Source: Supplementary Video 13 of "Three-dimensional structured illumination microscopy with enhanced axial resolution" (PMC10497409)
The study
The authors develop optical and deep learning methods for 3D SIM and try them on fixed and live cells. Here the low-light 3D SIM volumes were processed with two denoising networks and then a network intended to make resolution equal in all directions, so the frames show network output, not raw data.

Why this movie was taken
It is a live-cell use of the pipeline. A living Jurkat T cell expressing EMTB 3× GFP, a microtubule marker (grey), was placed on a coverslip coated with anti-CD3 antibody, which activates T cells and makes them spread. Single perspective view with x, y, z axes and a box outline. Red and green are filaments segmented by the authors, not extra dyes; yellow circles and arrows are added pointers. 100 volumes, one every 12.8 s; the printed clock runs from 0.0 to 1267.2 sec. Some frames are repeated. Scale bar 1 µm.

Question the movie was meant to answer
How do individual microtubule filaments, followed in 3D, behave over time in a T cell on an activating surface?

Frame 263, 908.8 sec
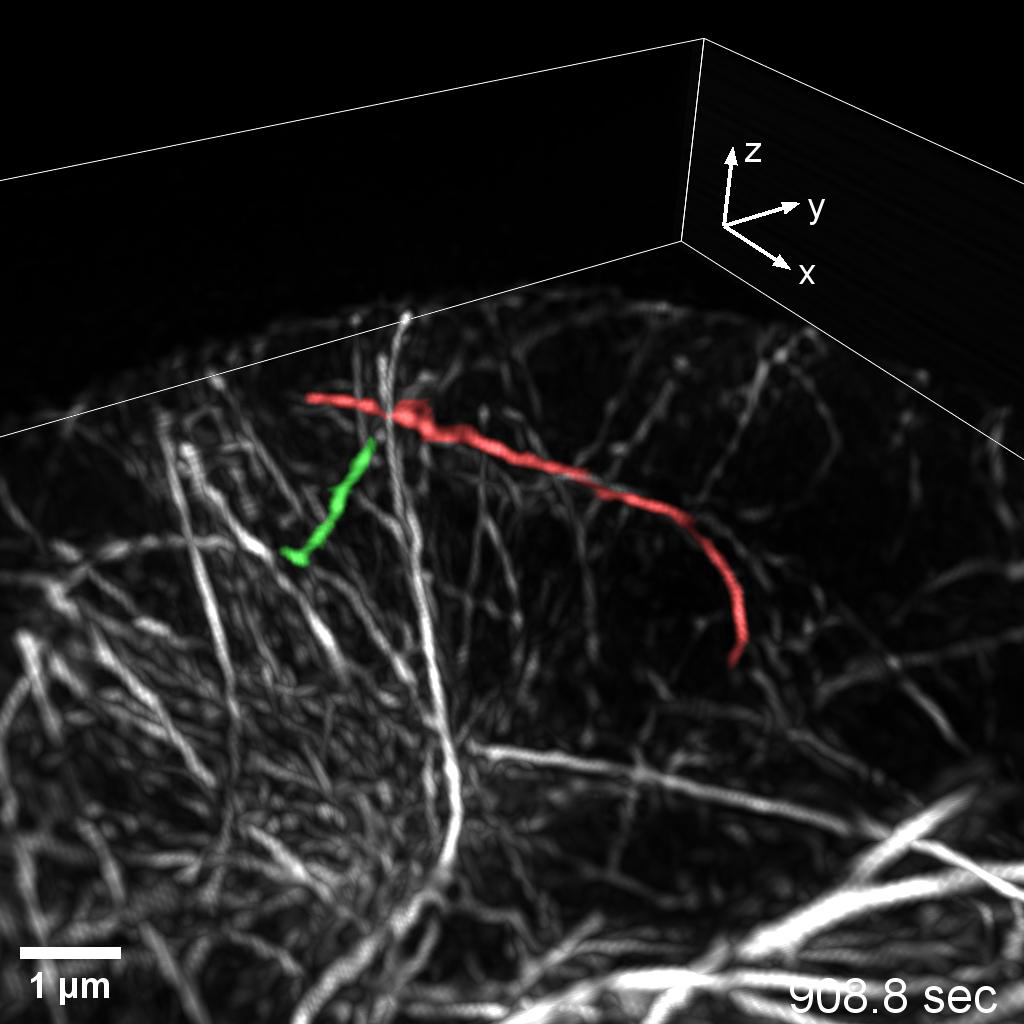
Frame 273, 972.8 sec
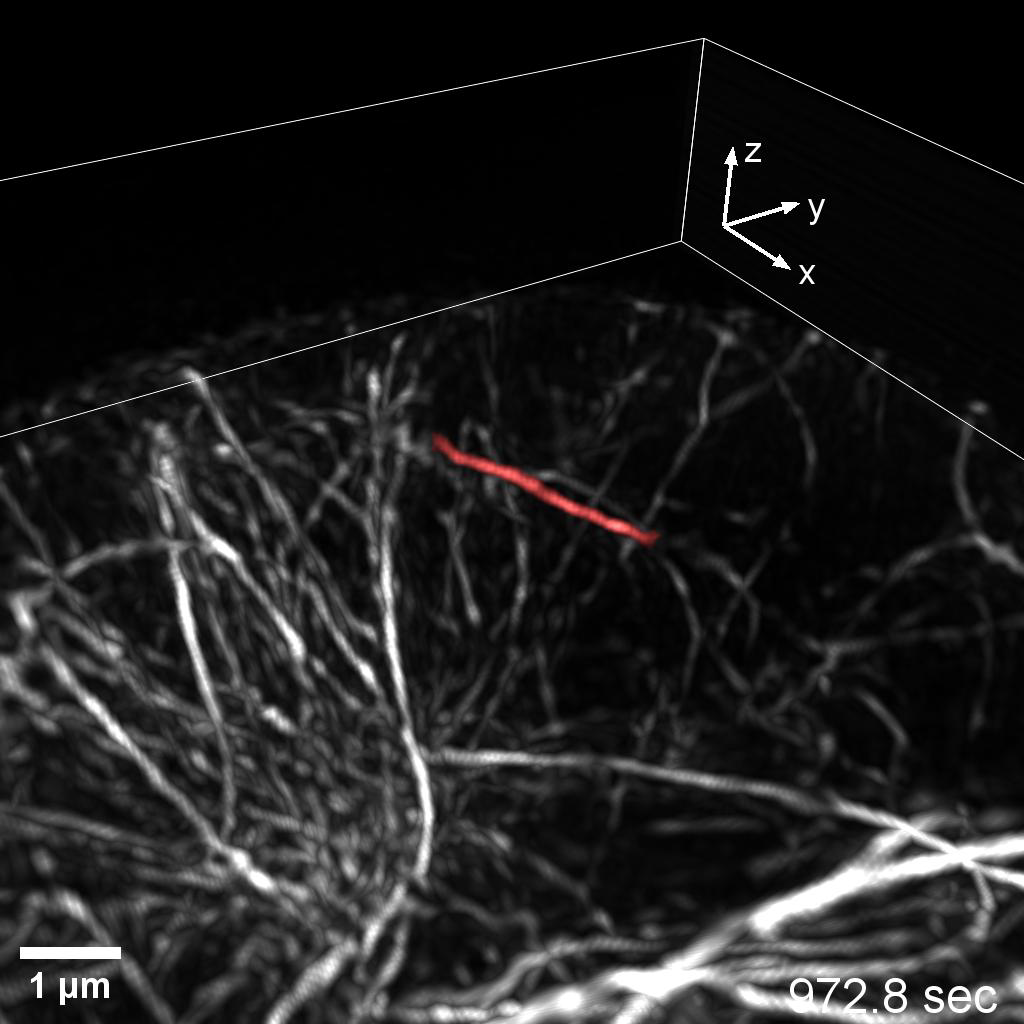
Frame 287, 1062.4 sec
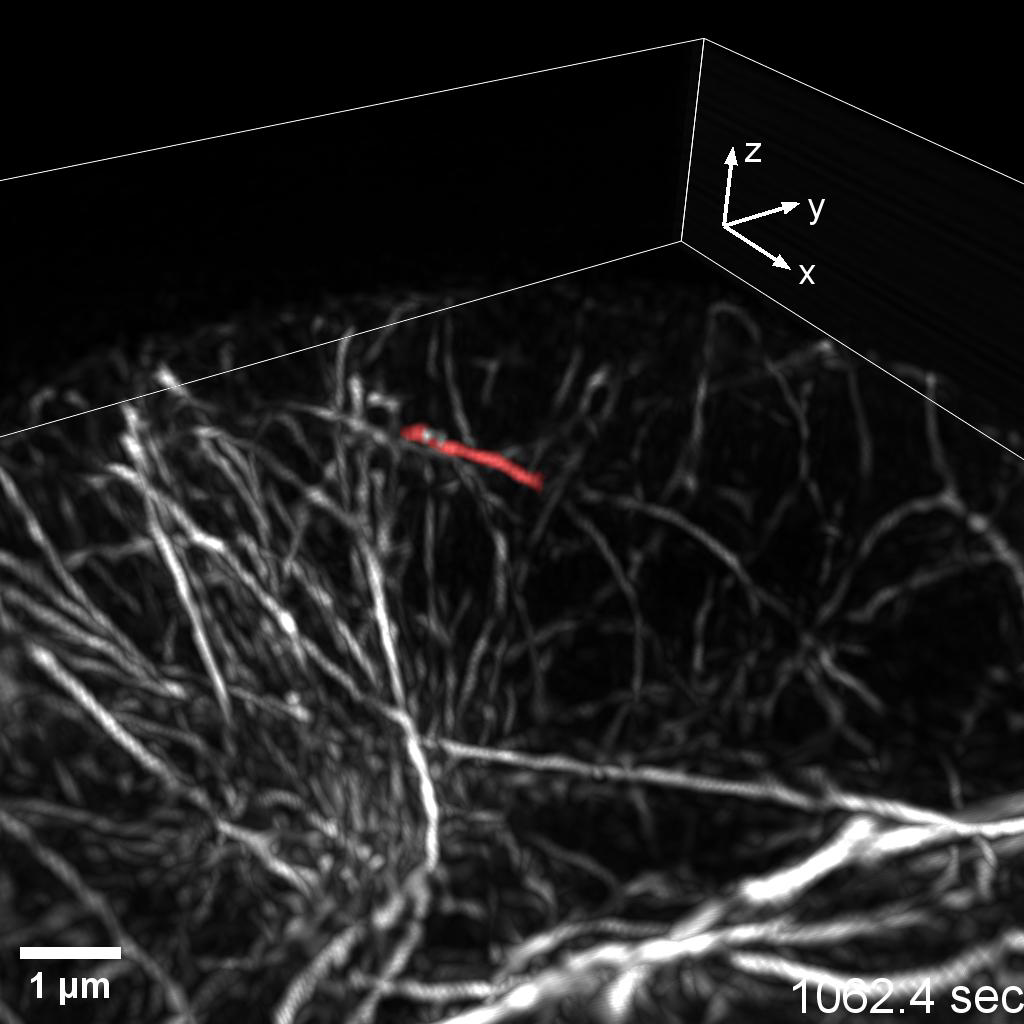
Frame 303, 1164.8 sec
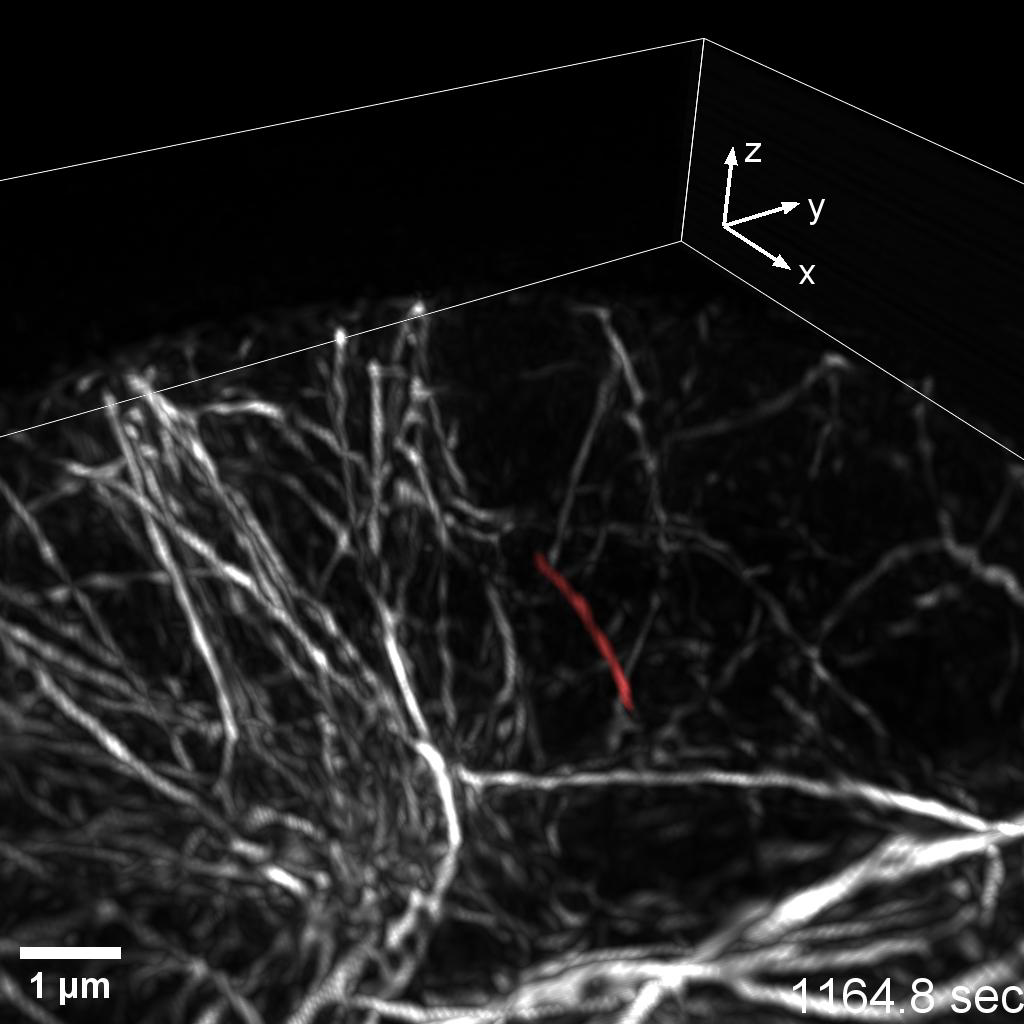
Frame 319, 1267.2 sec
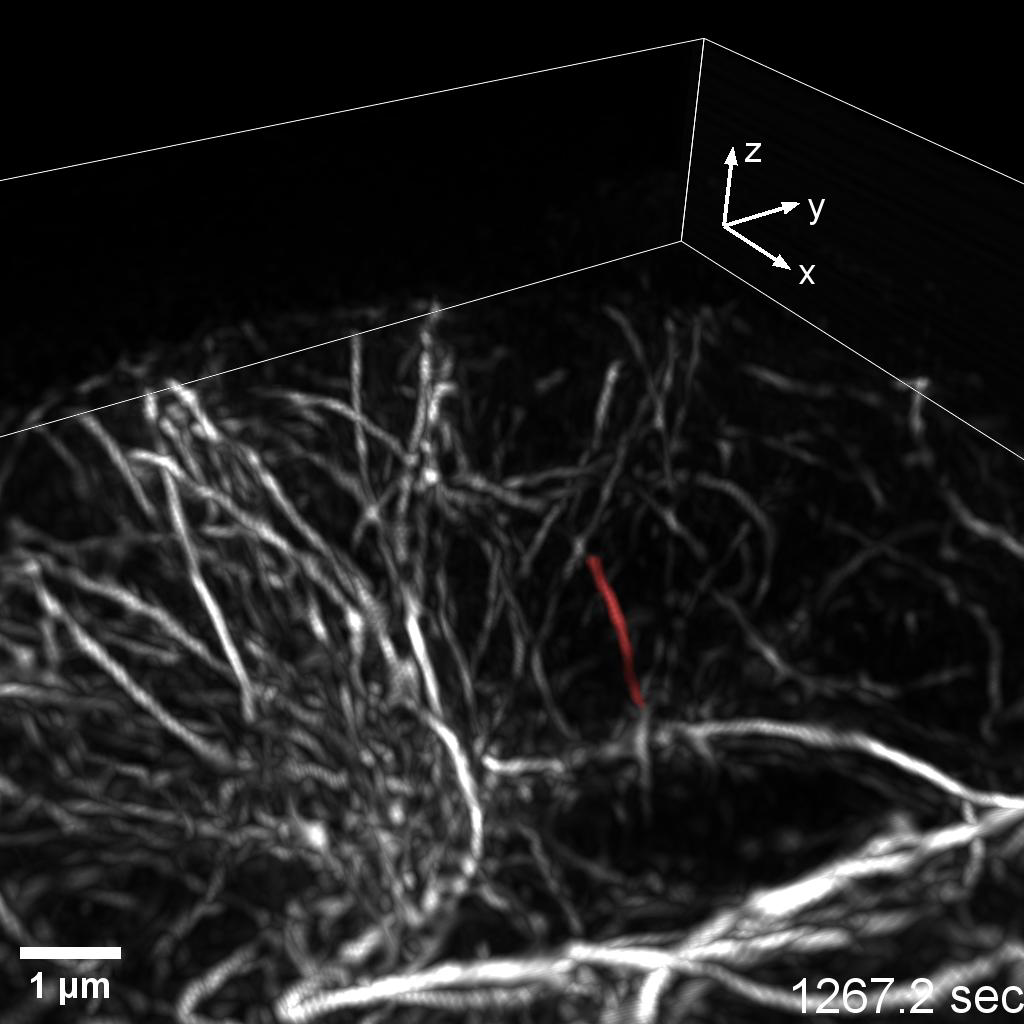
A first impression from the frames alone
The transient aster sits on a node that keeps its place for about 190 s. Note 19 called the aster a chance meeting because its rays resolved by 1075 s. In the close-ups, strands seem to meet at nearly the same spot at 972.8, 1024 (as a bright point), 1062.4 (many short rays), 1088, 1139.2 and 1164.8 s. By eye the spot shifts by only about 0.2 µm, while neighbouring strands change partners and orientation. A chance crossing should drift along its filaments as they move. A fixed site that repeatedly gathers filaments could be a small non-centrosomal organizing or anchoring point; Golgi and minus-end-protein sites are known in other cells. A stable crosslink could also do it. No growth out of the node is visible.

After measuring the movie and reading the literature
A microtubule crossing holds its place for minutes
In one activated T cell, several microtubules in turn cross one thin microtubule at nearly the same place for about four minutes; whether anything holds them together there, or whether this is just a long-lasting crossing in a crowded network, is not settled.

First, what went against a special site. This is one site in one cell. Its junction track is the longest of 594 (24 volumes), but time-shuffled data give longest tracks of 18 (median) to 27 (95th percentile), and eight tracks last 15 volumes or more. Persistence alone therefore does not separate it from chance. Replication could not be tested: the one other cell was too dense.

What is seen. A long, thin microtubule is met by others at nearly one place from about 934 to 1178 s. A detector blind to my hand-placed points finds a junction within 0.2 µm of it in 18 of 18 volumes from 960 to 1178 s. In the clearest ten volumes the spot scatters by 0.06-0.07 µm in the main view and 0.05-0.06 µm in the side view. Over the whole period it moves more, 0.33 µm in height after drift removal, and it had moved 0.38 µm just before settling.

The strands probably share a depth. Videos 14 and 15 render the same volumes, and Video 14 adds another azimuth and a side view. The spot is at the matching place, with equal peak value within four grey levels in 16 of 21 volumes. An epipolar test leaves an unexplained 4-px offset, so coincidence is shown only to about 0.2 µm.

It is not a single fixed focus. One right-hand strand leaves after about 1037 s, a different upper-right one arrives by 1088 s, and for about a minute there are two contacts 0.2-0.25 µm apart. The star of rays lasts about 40 s. Brightness, 1.44 times the arms, is high but inside the range of other crossings.

The account I favour, at about even odds, is a real contact, crosslink or entanglement on one slow microtubule. Binding and mechanism are untested. Long-lived chance crossings are the main rival. A nucleating or anchoring site is unlikely on this evidence: no growth out of it is seen and strands pass through. T cells do have non-centrosomal nucleation sites in regrowth assays, so it is not excluded.

The paper does not report the node, and no panel of Fig. 6 covers this time. Supplementary Fig. 20 shows a sliding attachment point in another cell. The nearest known result is transient pinning points in epithelial cells, usually under a minute. What is left as new is one longer example, in a T cell, at a crossing with changing partners. The original volumes would settle depth and sliding; plus-end, CG-NAP or gamma-tubulin markers would settle identity.

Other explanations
1. Long-lived chance crossings in a slow, crowded network, no bond (about 32%). For: shuffled null and 8 tracks of >=15 volumes; other persistent places; partners change; the site settles when global shifts fall from up to 13 px per volume to mostly 6 px or less, at most 8. Against: small scatter in two projections; matching depth; crossings need not touch, yet strands end or hook there.
2. Non-centrosomal nucleating or minus-end anchoring site (about 7%). For: short rays at 1050-1088 s, compact bright spot at 1011-1024 s. Against: no growth out of it seen, rays not resolved as a fan in the axial view, strands pass through, two contacts. No marker; 12.8 s sampling could miss growth.
3. Pinning to cortex, nucleus or organelle (about 8%). For: low position, roughly 0.5 µm above the lowest filaments by eye; position not tightened by removing network drift. Against: moved 0.38 µm just before; no membrane or cortex marker.
4. Projection or network artefact (about 3% for the crossing, higher for faint rays). All views share one network output, so they are not independent of it; persistence over separate volumes speaks against it.

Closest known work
Nearest: PMC4790857 (passages opened): transient stationary 'pinning points' along microtubules in LLC-PK1 cells, typically under 1 minute, against which dynein bends them. Same: a stationary place on a moving microtubule. Differs: epithelial cells, points defined on one filament rather than at crossings, shorter lifetime.
PMC10497409 (source, opened): microtubule-microtubule attachment point with sliding and buckling in another T cell. Differs: the point slides; one partner.
PMC5837996 (passages opened): non-centrosomal nucleation sites in T cells, CG-NAP dependent, in regrowth assays on fixed cells. Makes an organizing site possible; differs in method and no live node.
PMC3762337 (abstract only): dynein crosslinks antiparallel microtubules in vitro.
Left as new: one description of a microtubule site in an activated T cell that stays put for ~240 s while crossing partners are exchanged. Seven searches of titles and abstracts found no match; older work outside this collection was not searched.

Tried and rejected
Pure overlap at different depths: disfavoured, not excluded (offset). Repeated frames: each volume after frame 263 appears twice and was counted once. Whole-volume z drift: explains about 11 of 20 px of the late axial drop. Persistence as proof of a special site: rejected by the shuffled control. Drift correction as a way to show the node rides with the network: it did not tighten the position. Absolute epipolar test: limited by an uncorrected ~4 px offset. Replication in Video 16: uninformative.

